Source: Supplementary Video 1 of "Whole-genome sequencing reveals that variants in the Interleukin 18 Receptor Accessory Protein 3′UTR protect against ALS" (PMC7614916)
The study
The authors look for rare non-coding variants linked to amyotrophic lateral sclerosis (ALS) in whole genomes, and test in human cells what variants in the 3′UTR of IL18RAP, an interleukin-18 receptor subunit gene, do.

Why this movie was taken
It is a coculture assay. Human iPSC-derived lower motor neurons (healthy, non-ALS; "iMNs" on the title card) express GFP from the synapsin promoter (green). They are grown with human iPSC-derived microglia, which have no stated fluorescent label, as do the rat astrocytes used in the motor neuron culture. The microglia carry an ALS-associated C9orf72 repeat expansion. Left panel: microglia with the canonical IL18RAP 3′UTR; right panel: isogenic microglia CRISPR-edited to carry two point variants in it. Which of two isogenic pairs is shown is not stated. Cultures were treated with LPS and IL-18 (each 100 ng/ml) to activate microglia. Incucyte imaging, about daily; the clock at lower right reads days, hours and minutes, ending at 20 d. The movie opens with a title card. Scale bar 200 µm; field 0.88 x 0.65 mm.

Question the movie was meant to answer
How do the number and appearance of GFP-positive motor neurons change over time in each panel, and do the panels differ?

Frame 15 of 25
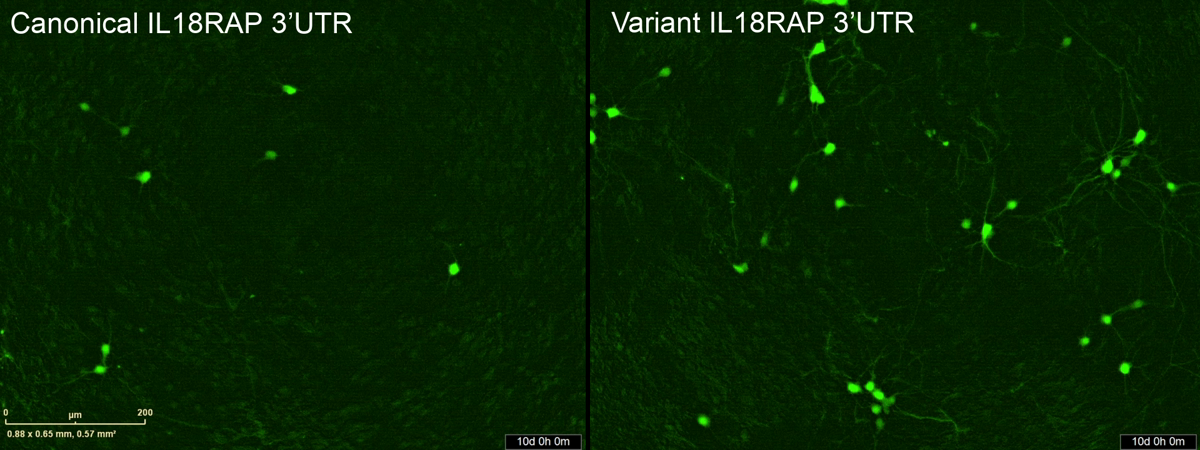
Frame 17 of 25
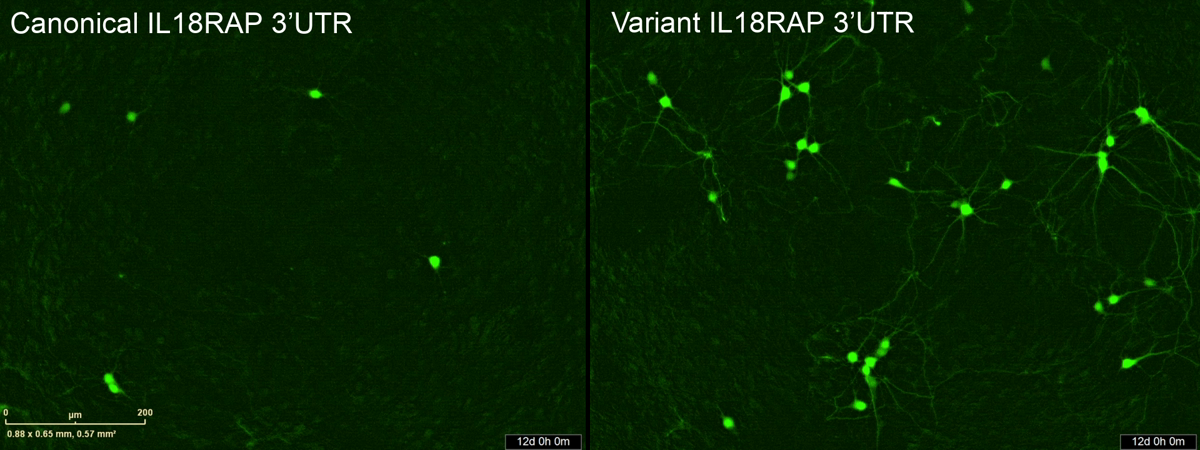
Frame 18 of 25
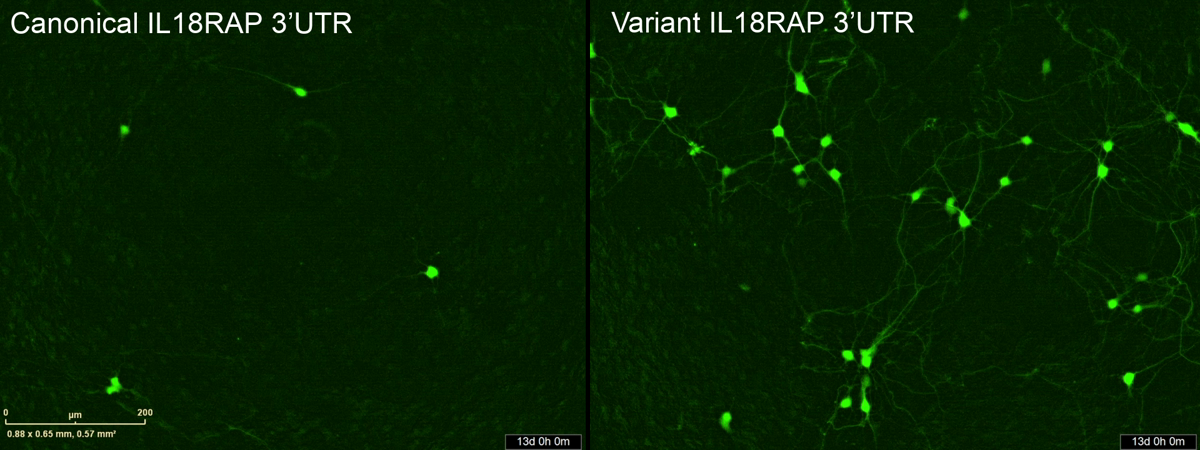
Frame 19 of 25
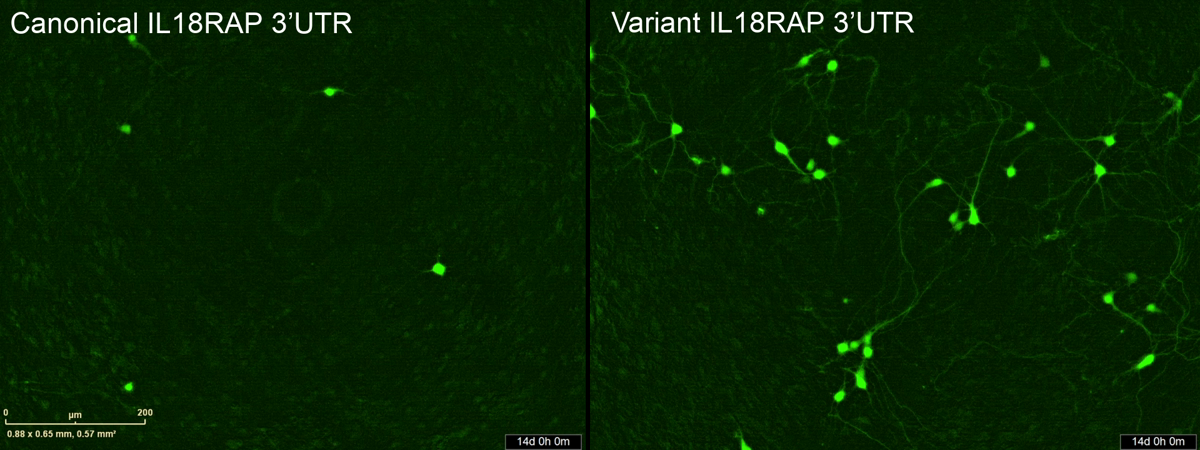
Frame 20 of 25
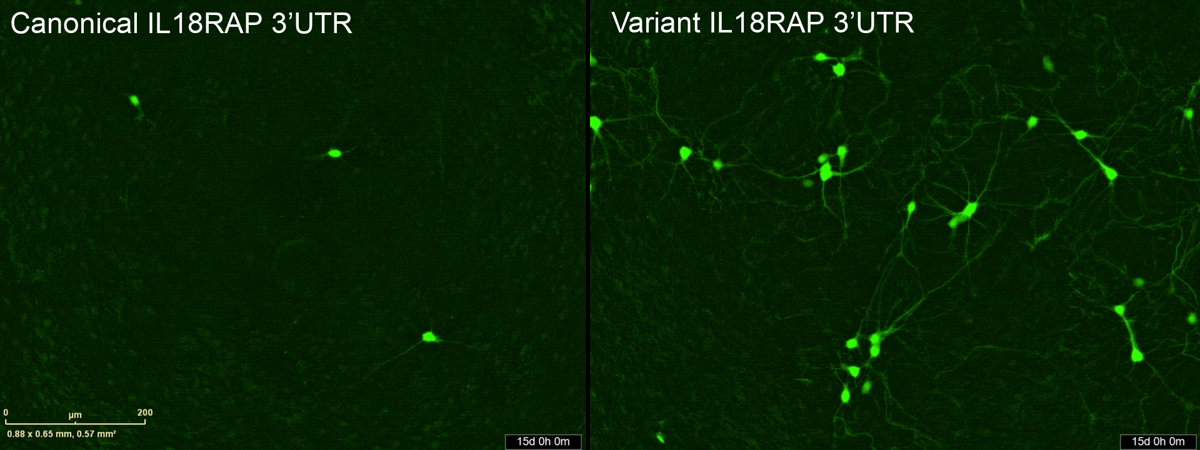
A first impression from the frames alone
Two neurons far apart on one neurite track appear to reel together over about six days, then stop as a close pair. Seen: the separation of the two apparent matches shrinks nearly every day, from roughly 300 µm on day 10 to about 230, 155, 120, 95, 50 and 30 µm by day 16 (my estimates, close-up scale about 1 µm per pixel). It then stays near 25-40 µm to day 20. Both seem to move, and their separation does not depend on field drift. Inference: a steady approach of tens of µm per day along a shared track, ending near contact, looks more like towing by a shortening link or directed somal translocation than random wandering. Established: neurites can generate tension and pull on cell bodies. Daily sampling and a second dim soma nearby on days 10-11 leave identity uncertain.

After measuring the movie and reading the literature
Two distant neurons come close over six days
In one dish of human motor neurons, one pair of cell bodies about 290 µm apart came within about 30 µm of each other over six days and stayed together while their neighbours did not gather, but whether a shared nerve fibre pulled them is not tested.

What cannot be tested comes first. The movie has one frame a day and no force readout, and there is no second movie, so "reeling in" cannot be shown. A control for the connecting fibre came out mixed.

What is seen is one pair of neurons coming together. A is a large, bright, multipolar cell near the panel divider; B is the soma at the foot of a long fibre. They are 270-305 µm apart on days 7-10, then 225, 153, 117, 92, 49 and 28 µm on days 11-16, closing on 6 of 6 steps, and 22-40 µm apart to day 20. The first reader's estimates hold. Drift cannot do this, because a common shift leaves the separation unchanged. Identity is secure from day 12 (153 to 28 µm). Before that, A has nearer neighbours and B makes one 72 µm step. Automatic linking recovers the approach in 2 of 6 settings, and an earlier tracker missed it.

Random directions with the same step lengths rarely give such a fall (8.5e-5, or 1.1e-3 from day 12). But the pair was chosen by eye from hundreds, and over six days large approaches and large separations are about equally common in the panel. Chance remains a real rival.

The neighbours help. The 7-9 other somata within 300 µm move inward in 23 of 47 steps, with no steady trend. The whole region is therefore not contracting around the pair, although a very local contraction of the unlabelled glia is possible.

The fibre is weaker evidence than it looks. Fibres between A and B are visible, and a node, placed by eye, nears both cells. Yet on days 10-11 over 40% of control routes between other somata are at least as bright on average as the A-B route; only on days 12-13 does it stand out, at 10-16%. The route is also kinked rather than taut. B's process points along the track before B moves, which fits translocation as well as towing.

The source paper scores survival and, in the passages and figures examined, does not describe or plot movement. The kind of event is known: neurite tension gathers locust neurons into clusters, and human induced neurons shift and cluster over months. What is left as new is one tracked pair of human motor neurons on glia. It says nothing about the IL18RAP variant. Imaging every 10-20 minutes and laser-cutting the fibre would decide the mechanism.

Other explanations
1. Chance meeting of wandering somata, selected by eye: about 25%. With the observed step lengths and random directions, a monotone fall from 290 to at most 30 µm has probability 8.5e-5, or 1.1e-3 from day 12. The pair was chosen afterwards from 172-362 trackable pairs over many start days, so this is suggestive only. Across the six tracker settings, pairs approaching by at least 120 µm to under 60 µm number 0-6 over 4 days and 0-5 over 6 days; pairs separating likewise number 0-2 and 0-5. Over 6 days the two are about equal, which counts against any panel-wide gathering and favours this rival.
2. Identity swap: about 10% that days 10-12 join different cells; about 5% for days 12-16. This would shorten the approach to 153-28 µm, not remove it.
3. Contraction or flow of the unlabelled glial layer: about 10%. Background patches near the pair do not register, but the neighbours, which ride the same layer, move inward in only 23 of 47 steps. A very local contraction under the pair alone is not excluded.
4. Stage drift or display artefact: rejected. A common shift cannot alter separation, and the defocused frame 22 comes after the approach.

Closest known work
Nearest: PMC3904852 (opened by passages), locust neurons in culture. It states that tension along neurites drives neurons to migrate into clusters, with a force model. Same: connected cells come together. Different: insect, network-level.
PMC9578684 (opened by passages): human iPSC-induced neurons, 904 tracked, shifting and clustering over months. Same: human induced neurons gather. Different: weekly images, arrays.
PMC6783273 (opened): rat cortical neurons migrate and cluster, modelled as activity dependent.
PMC11790904 (opened): leading-process tension triggers somal translocation.
PMC7118143 (opened): human iPSC dopaminergic neurons migrate directionally.
PMC5561127 (opened): zebrafish cell bodies move away from anchored axon tips, the opposite direction.
PMC2717249 (Anava 2009, cited) is not in the open collection, so it was not read.
Left as new: one tracked pair of human motor neurons on glia.

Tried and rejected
Path length as evidence of a shortening link: withdrawn, because control routes between other somata look as good on days 10-11. Background registration as a test of glial flow: uninformative near the pair, works on a soma-rich patch; replaced by the neighbour test. First tracker missed the pair and was discarded. A variant-versus-canonical comparison is not possible with so few canonical neurons.

